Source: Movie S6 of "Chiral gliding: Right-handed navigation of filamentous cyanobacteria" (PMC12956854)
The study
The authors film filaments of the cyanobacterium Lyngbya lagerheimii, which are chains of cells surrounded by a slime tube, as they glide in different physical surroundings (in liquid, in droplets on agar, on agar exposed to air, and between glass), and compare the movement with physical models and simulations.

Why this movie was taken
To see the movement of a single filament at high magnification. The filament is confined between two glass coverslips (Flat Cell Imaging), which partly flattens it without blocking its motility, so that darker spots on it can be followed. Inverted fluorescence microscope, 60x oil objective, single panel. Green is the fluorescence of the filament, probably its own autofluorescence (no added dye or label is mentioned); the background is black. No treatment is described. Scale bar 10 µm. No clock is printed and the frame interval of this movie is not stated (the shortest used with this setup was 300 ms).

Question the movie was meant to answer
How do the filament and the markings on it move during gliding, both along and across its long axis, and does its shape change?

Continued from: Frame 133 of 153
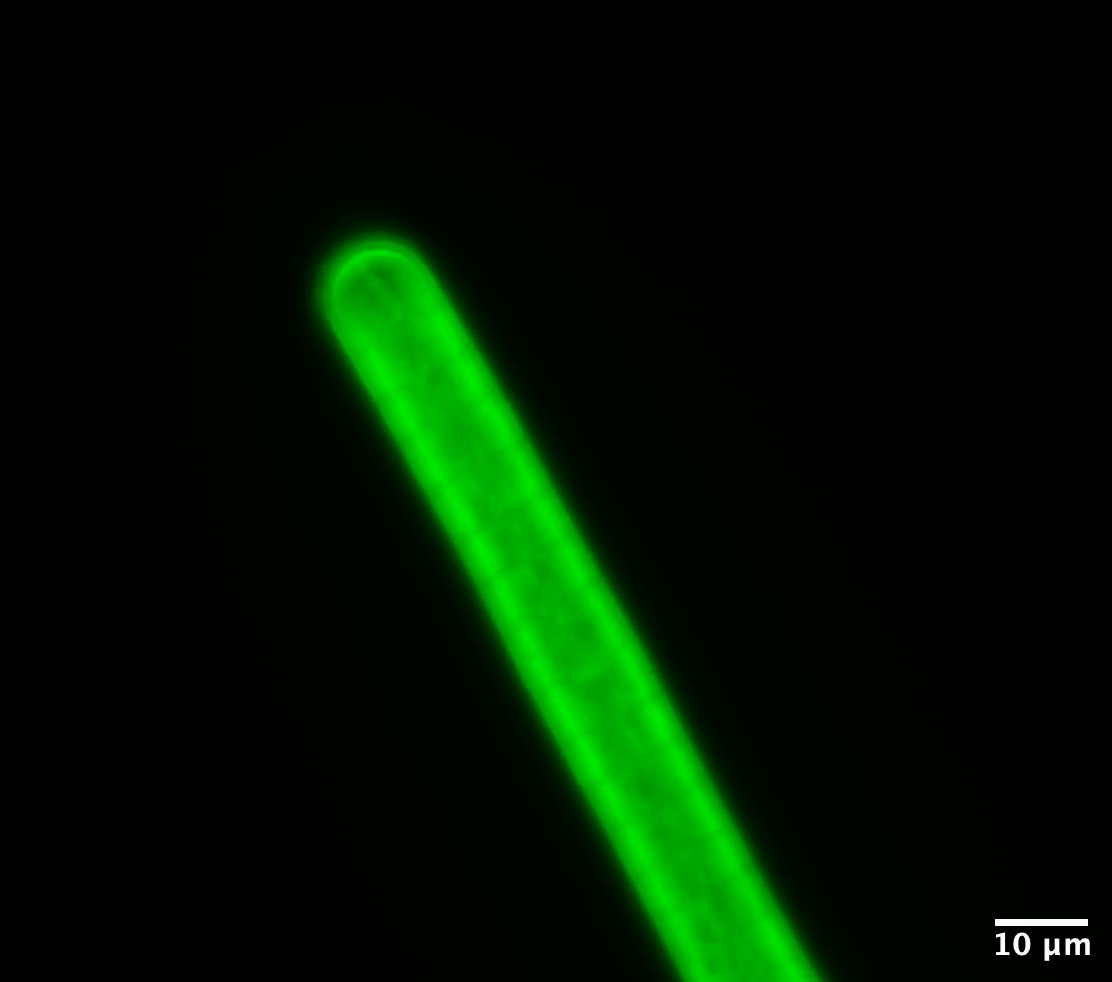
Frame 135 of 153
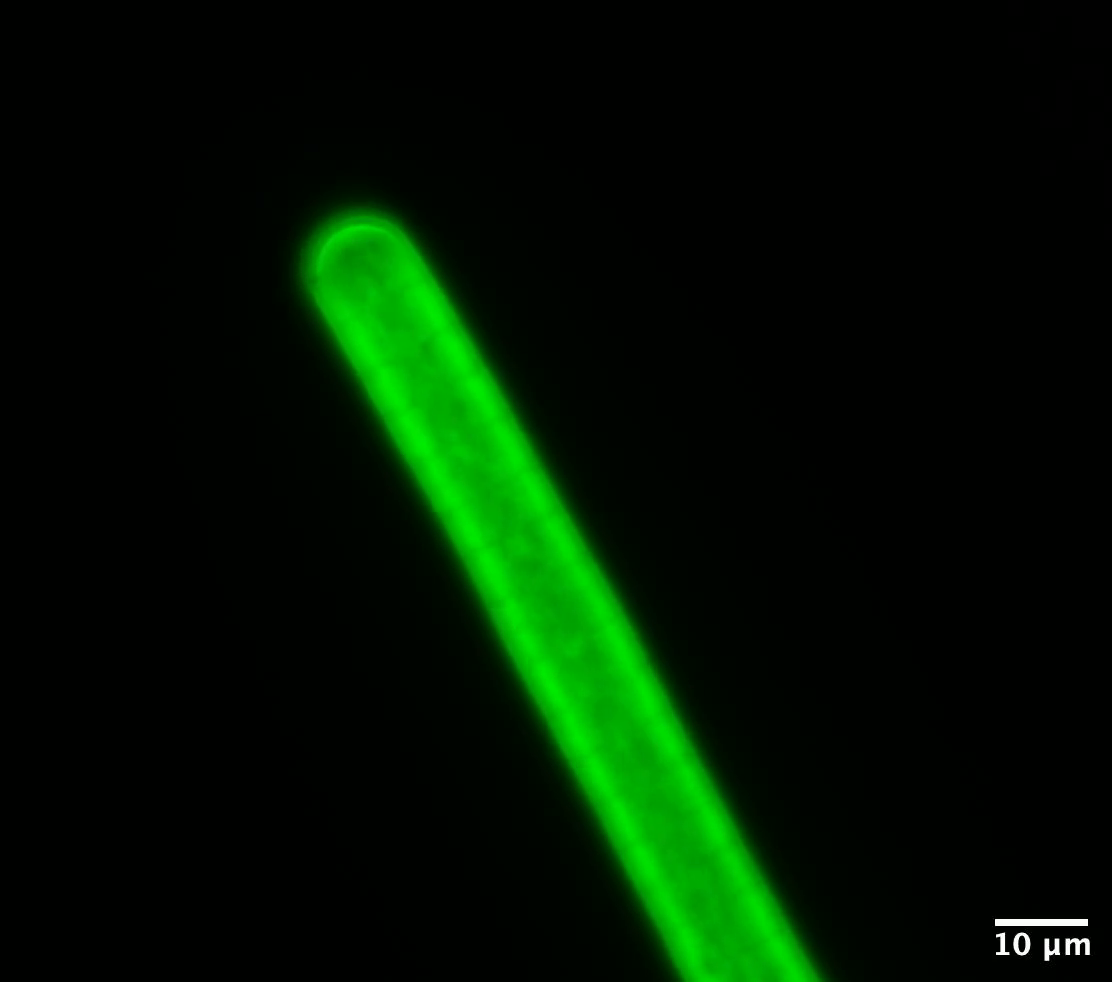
The trichome appears to jump ahead: its terminal cell advances about 3.2 µm in two frames, nearly all of it (roughly 2.7 µm) in the first step, before returning to about 0.5 µm per frame. The whole front portion shifts as one body, without stretching behind the tip. Its markings jump too: across the same step they move about 0.7 µm to the right, some six to seven times the usual step, so the chain has rolled about as far ahead as it has glided. In the terminal cell the fine axial streaks give way to a broad dark patch from the midline to the left, the stage that followed the same streaks one turn earlier.

A gap of about five missing frames is the simplest explanation, because glide and roll both skip ahead by about six ordinary steps and then carry on normally. A sudden release from sticky slime could also drive a screw-coupled chain forward and round together, but the step should not be read as a true burst of propulsion. The tip drifts slightly farther left, while cap shape and width stay unchanged.

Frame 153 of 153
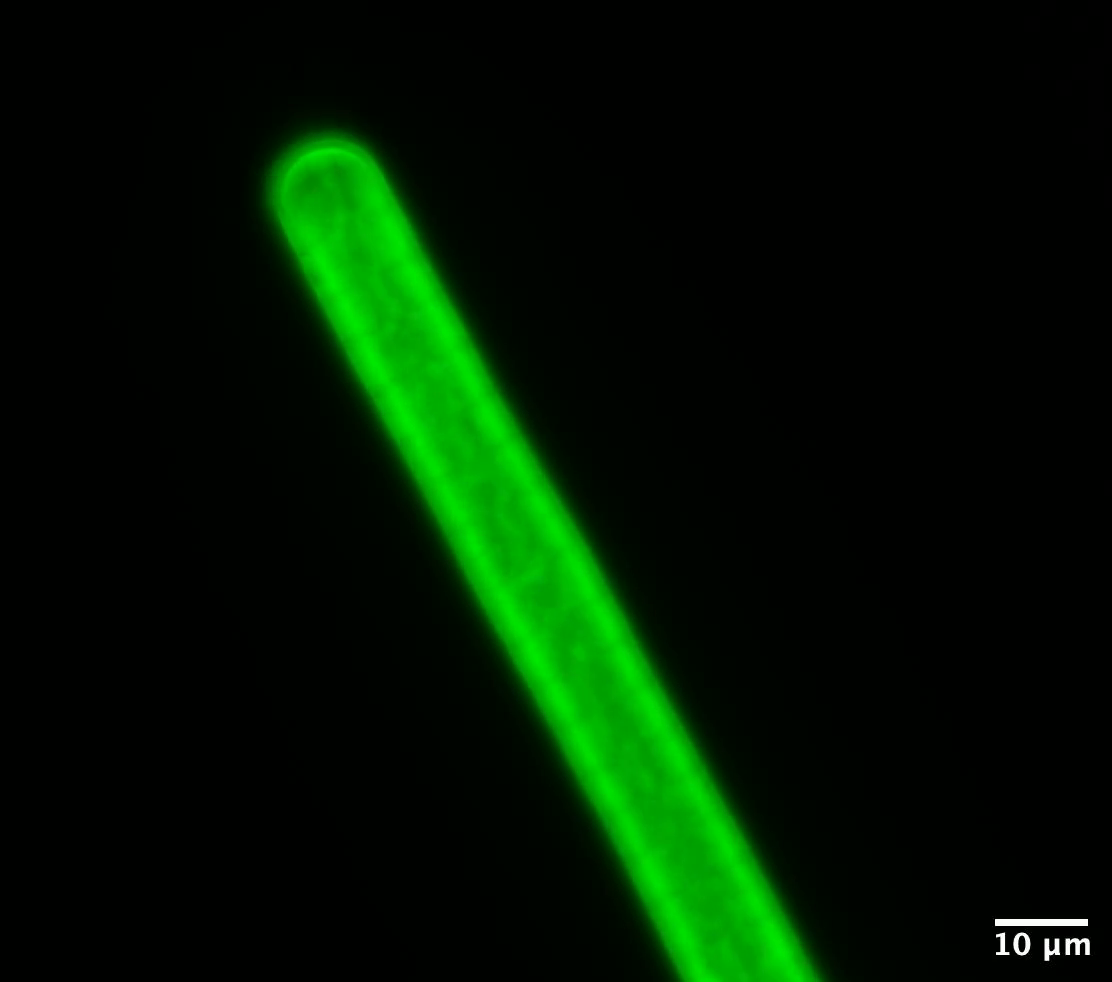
The trichome completes its second turn and goes on rolling as it glides. By the end, the marks in the front 30 µm and those around the transverse streak 51 µm behind the cap match their arrangement around frame 84, one turn and about 32 µm of travel earlier. The terminal cell's dark patch moves from the left toward the midline and breaks into short axial streaks, and a faint curved mark just ahead of the transverse streak sharpens left of the midline; both are the same features coming round again, not merely marks coming back into focus.

The terminal cell advances nearly 9 µm, about 0.5 µm per frame, in even steps and somewhat faster than before. The sideways drift of the marks speeds up too, to about 0.18 µm per frame, so glide and roll stay coupled. The absence of another jump supports a recording gap at the previous step. The tip turns back from its farthest left and veers right by about 1 µm, again in time with the rolling. Cap shape and width stay constant.

Overall, the movie shows a nearly rigid chain, slightly bent at its tip, advancing like a screw by about 32 µm per turn. Small surface waves and the force-generating machinery remain unresolved.

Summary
The *Lyngbya* trichome glides as a coherent chain of cells and rolls about its long axis as it advances, probably propelled by forces distributed along its surface against slime and glass. From frame 1 to 153 its terminal cell advances about 67 µm, between five and six filament widths, at 0.4 to 0.5 µm per frame, without reversal or visible pause. Over this distance it makes about two full turns: the markings return to the same arrangement about every 77 frames, or every 32 µm of travel. The 2.7 µm step after frame 133 is probably a gap of about five frames in the recording, because the roll skips ahead by the same proportion as the glide. If the frames were taken at 300 ms, the shortest interval stated, the speed would be about 1.4 µm/s and a turn would take about 23 s, but the true interval is unknown.

The tip swings from side to side by about 1 µm once per turn: right by frame 20, left by 58, right by 96, left by 133 and right again by 153. A slightly bent front end carried round by the rolling explains this. Width, cap shape and the spacing of the cross-bands stay constant. The motor itself is not visible; slime extrusion, pili-like motors and small surface waves all remain possible.

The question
Along the axis, the trichome translates steadily and as one body. Faint cross-bands, probably cross-walls, and a transverse streak about 51 µm behind the cap keep their distances from it to within about 0.3 µm, so the front portion neither stretches nor shortens measurably.

Across the axis, it rotates. Markings from the terminal cell to more than 50 µm behind it move from the left flank to the right (facing forward) throughout the movie, at 0.1 to 0.18 µm per frame, fade near the right, and come round again one turn later. If the face nearest the viewer is in focus, this is clockwise as seen from behind, in line with the authors' own title for the movie, "Clockwise rotation of the filament about its long axis"; the movie alone does not say which face is in focus. The pitch stays near 32 µm while the speed varies, so roll and glide are coupled, as reported for *Fluctiforma* (PMC12286601).

Overall shape is constant apart from the slight rotating bend; submicrometre deformations cannot be excluded.

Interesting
1. The tip's swing keeps time with the rolling, with a period of about 77 frames. Its size falls from about 0.6 µm either side near the tip to about 0.2 µm at 35 to 50 µm behind it. A fixed bend in the front cells is the likely cause. Confidence is fairly high for the link with rolling, lower for the cause of the bend. Filming the same tip after a reversal, or without confinement, would test it.

2. The marks cross the filament too slowly to lie on its surface. At one turn per 77 frames a surface mark would cross the midline at about 0.5 µm per frame; these move at 0.1 to 0.18, as expected about 2 µm from the axis. They are probably pigment structures inside the cells, so the whole cell body turns. The envelope would then follow a path nearly 50° from the axis, steeper than the mean 21° measured for surface complexes in *Fluctiforma* (PMC12286601). Confidence is moderate, since flattening could distort the view. Surface-bound beads or a focal series would test it.

3. The trailing segments stay within about 0.6 µm of one path while the tip swings. The slime tube or a deposited trail may guide them, though stiffness and confinement could suffice. The near-constant track is clear; its cause is a guess. Labelling the slime, or comparing looser confinement, would test it.

